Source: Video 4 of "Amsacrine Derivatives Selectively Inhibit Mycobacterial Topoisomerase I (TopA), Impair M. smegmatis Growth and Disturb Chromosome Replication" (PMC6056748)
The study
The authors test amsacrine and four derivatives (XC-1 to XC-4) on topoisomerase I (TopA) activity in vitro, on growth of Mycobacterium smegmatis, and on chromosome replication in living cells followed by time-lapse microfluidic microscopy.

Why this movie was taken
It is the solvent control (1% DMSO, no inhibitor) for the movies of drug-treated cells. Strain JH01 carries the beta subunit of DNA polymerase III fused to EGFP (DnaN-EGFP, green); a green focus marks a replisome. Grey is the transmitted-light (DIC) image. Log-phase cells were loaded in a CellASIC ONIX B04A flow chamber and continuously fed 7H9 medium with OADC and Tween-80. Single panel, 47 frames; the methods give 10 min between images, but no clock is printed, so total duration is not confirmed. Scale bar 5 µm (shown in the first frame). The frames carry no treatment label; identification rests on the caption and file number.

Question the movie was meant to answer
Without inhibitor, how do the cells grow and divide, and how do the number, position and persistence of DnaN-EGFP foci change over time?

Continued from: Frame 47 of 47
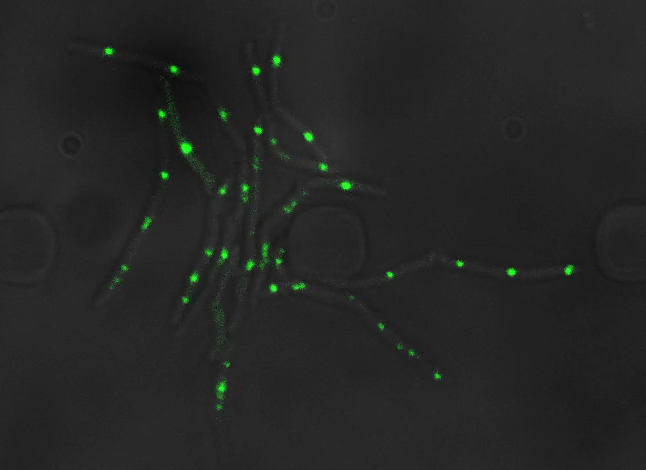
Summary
*M. smegmatis* cells extend at their poles, copy their chromosomes and come apart at different times. DnaN gathers at active forks as foci and spreads as haze when clamps are released. Two kinked chains, about 8.5 and 10.5 µm long, grow into a branching microcolony about 36 µm at its widest over 46 intervals, or 7.7 h if frames are 10 min apart.

Several compartments load clamps by frame 4. One chain mostly releases them around frames 16–18, and one stretch restarts almost at once. Completed rounds that could be followed last about 13–16 intervals (roughly 2.2–2.7 h), and the gaps between them range from none to four diffuse frames. In other work, DnaN-mCherry cells copied for 119 ± 16 min and stayed diffuse for 27 ± 10 min [PMC6761567], so a 10 min interval is plausible. Two foci often appear together at separated sites, probably on segregated sister chromosomes (around frames 15, 31 and 39). Sisters hinge apart around frames 22–32, some already replicating. By frame 47 some compartments are restarting, another has just turned hazy, and some tips still advance.

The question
The movie answers it partly. Elongation and hinging separation are clear (frames 1, 20, 22–32, 47), but septa are not resolved, so division times and cell counts are inferred. Total foci rise from one or two (frame 1) to seven bright and a few faint (20), about 30 (36) and 40–45 (47). They lie at spaced positions along the rods, split or merge, usually persist for many frames, then disperse and return (14–20, 35–42). Blurred foci, uncertain cell boundaries and unlabelled origins limit round timing. One microcolony gives no population rates, and on its own, without an untreated comparison, it cannot show whether DMSO is harmless or what inhibitors change.

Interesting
1. Two separated foci often appear together within one compartment (frames 15, 31, 39). Sister chromosomes may initiate before the cells visibly separate. In other work, new rounds start almost simultaneously near the middles of the two daughters [PMC6761567], so a hidden septum may already divide them. I am moderately confident that they are two chromosomes, less so that the cytoplasm is still shared. Labelling origins and septa (ParB, a membrane dye) alongside DnaN would test this.

2. Neighbouring presumed sisters wait different times before restarting: some stay hazy as others reload (17–22), the long arm's two outer daughters differ by two intervals (39–41), and part of the rod beyond its junction may lag by four or five (39–44). Inherited pole age or birth size may set the gap. The difference is fairly clear, its cause a guess. Tracking pole age and length across many lineages would test it.

3. The long arm's inner half keeps a focus in every frame from 24 to 47, 23 intervals, well beyond completed rounds elsewhere. Its signal brightens around frame 36, a pair merges at frame 41, and from frame 44 haze rises without the focus dimming. Slow or stalled forks, a second round begun without a visible gap, or a non-replicative clamp cluster could explain it. The long persistence is clear, its cause a guess. Co-imaging another replisome protein, such as SSB, and origin and terminus markers would help distinguish them.

